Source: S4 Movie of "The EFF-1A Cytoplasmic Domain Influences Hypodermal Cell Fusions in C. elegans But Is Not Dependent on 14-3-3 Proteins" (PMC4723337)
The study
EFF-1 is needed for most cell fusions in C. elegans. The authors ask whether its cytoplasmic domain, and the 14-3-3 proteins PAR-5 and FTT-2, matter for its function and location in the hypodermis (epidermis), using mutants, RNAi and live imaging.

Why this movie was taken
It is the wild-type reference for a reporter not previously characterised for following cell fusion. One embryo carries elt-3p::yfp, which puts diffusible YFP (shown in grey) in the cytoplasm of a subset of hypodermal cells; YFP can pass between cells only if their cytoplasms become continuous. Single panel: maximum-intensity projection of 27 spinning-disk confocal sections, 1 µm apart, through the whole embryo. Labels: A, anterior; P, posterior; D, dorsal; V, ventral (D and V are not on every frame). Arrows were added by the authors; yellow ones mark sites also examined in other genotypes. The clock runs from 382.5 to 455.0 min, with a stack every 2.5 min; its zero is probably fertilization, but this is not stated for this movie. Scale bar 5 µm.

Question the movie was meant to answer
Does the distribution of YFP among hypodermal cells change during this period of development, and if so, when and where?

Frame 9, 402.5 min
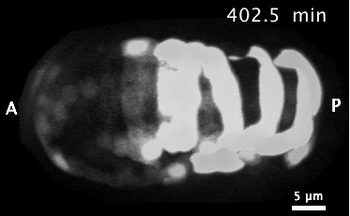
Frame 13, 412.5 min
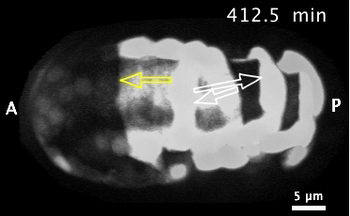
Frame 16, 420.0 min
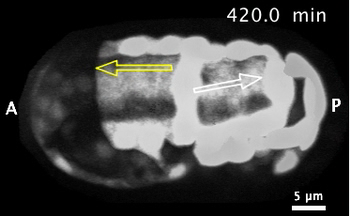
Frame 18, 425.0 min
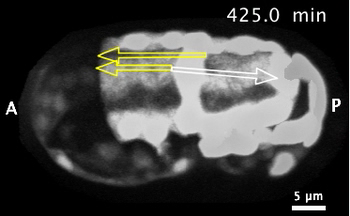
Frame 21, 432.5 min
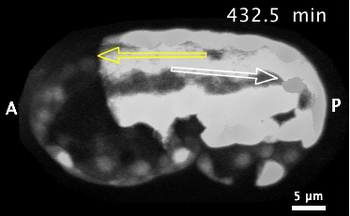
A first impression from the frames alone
A YFP-rich central cell stays closed while both neighbours belong to fused compartments, then opens on both sides within about one interval. Seen: the strip keeps steep edges across the near-side dim band from 410 to 427.5 min. By 430 min those edges are gone on both sides, the strip dims and narrows within the band, and the anterior compartment brightens. Inference: the neighbours were already fusion-competent at other borders, so the strip itself may have been limiting, for example through late EFF-1 at its membrane. This bears on two-sided EFF-1 requirement and on its cytoplasmic control. Saturation could hide an earlier narrow pore.

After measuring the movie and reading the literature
Bright skin cell joins both fused neighbours late
In one worm embryo, one brightly labelled skin cell kept its contents for at least 15 minutes while the cells on either side had already merged with others, and then appeared to share its label with both sides within about one or two 2.5-minute intervals.

What cannot be shown comes first. This is one cell in one wild-type embryo. None of the four other movies opened repeats it clearly, and the movie contains no fusogen signal, no bleaching test and no cell identities. Why the cell waited is therefore untested.

Dorsal epidermal cells of the C. elegans embryo lie side by side like planks and fuse into long syncytia. When a YFP-rich cell fuses with a dark one, its YFP spreads and its thin central part dims. The first reader saw one bright mid-body cell stay bright between two already fused compartments, then open on both sides.

The wait is real. In the thin dim band the strip stays clipped at 209-211 in 8 of 8 frames from 410.0 to 427.5 min, beside an anterior compartment at 53-67 and a posterior one falling to 73-85. The anterior edge is steep in all eight frames, the posterior in seven. Both flanks had visibly fused: one donor emptied forward by 410.0, another began emptying into the dark cell behind the strip at 412.5.

The opening is less abrupt than described. At 430.0 the edges are weaker, not absent, and the strip needs until about 440 to reach its neighbours. Its unsaturated neighbours are the better clock: both rise at 427.5 while unfused head tissue does not, so exchange probably began between 425.0 and 427.5 on both sides. The embryo rolls and the dim band narrows as its floor brightens, so geometry is not excluded. However, the largest shift of the band and an earlier narrowing produced no rise. Either border could have led; the posterior is slightly softer.

The proposed cause, late EFF-1 in the strip, cannot be judged. EFF-1 is needed on both sides of a border, but the neighbours were seen to fuse only at other borders. Scheduled assembly, with local syncytia first and joins later, is simpler. In an ftt-2 AJM-1 movie one single border also outlasts those on either side. The second YFP movie has a closed bright strip, but elsewhere and beside an unfused cell.

The paper displays the event: Fig 3 shows the strip closed at 427.5 and merged by 432.5, and its arrows reach across it. It calls the series stepwise and reproducible without naming this join; Figs 1 and 7 add no order. Asynchronous loss of hyp7 borders is already published. What is left is a measured delay at one cell. It would matter more if the same identified cell opened last, on both sides, in several wild-type embryos imaged without clipping.

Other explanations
CAUSE. 1. The strip itself is limiting, e.g. late EFF-1 (first reader), about 0.2. For: EFF-1 is needed in both partners and EFF-1-negative cells stay closed to EFF-1-positive neighbours (S2 Fig); here both sides opened within about one interval. Against: no EFF-1 signal in this movie; neighbours were seen to fuse only at other borders, so their competence at the strip is untested.
2. Thickness or rolling makes the strip look bright then dim, under 0.1 as the whole cause. For: band narrowing accompanies the neighbours' rise. Against: contrast of over 100 grey levels at fixed edges for 15-17.5 min; a bigger shift and an earlier narrowing gave no rise; the head did not brighten.
DETAIL, compatible with either cause. 3. One border opened first and the other within 2.5 min, about 0.4. The posterior edge is softer at 427.5 and 430.0 (19.6 and 6.9 against 27.6 and 14.8), weakly favouring posterior first. Optics could do the same.
4. A small pore existed earlier, hidden by clipping, about 0.15. Against: neighbours do not brighten before 427.5 (anterior 67 falling to 53 over 412.5-425.0).

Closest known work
Nearest: PMC4723337 (source, opened). Same embryo and the same join within its arrows; stepwise, reproducible fusions. Left as new: only the measured delay and the near-simultaneous label rise on both sides of 1 cell in 1 embryo. PMC5612239 (opened at passages): wild-type dorsal hyp7 borders disappear progressively, 4+/-1 remaining at twofold; same asynchrony, junction counts only, no named last cell. PMC12772960 (opened at passages): embryonic hyp7 built progressively by EFF-1; no border order found. Podbilewicz and White 1994, cited there for the fusion pattern, was not found in my searches, so it may already list this join.

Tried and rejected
Edges 'gone' at 430.0: rejected, reduced and fading over about 10 min. Opening only at 430.0: unlikely, neighbours rise at 427.5. Global brightness change: rejected, head flat or falling. Rolling alone: unlikely but not excluded. Slow clearing as a sign of a special narrow pore: rejected, another donor in the embryo was also slow. Matching the strip to the S5 strip: rejected on position and unfused posterior neighbour. S6 ridge score: noisy, used only where images agree.

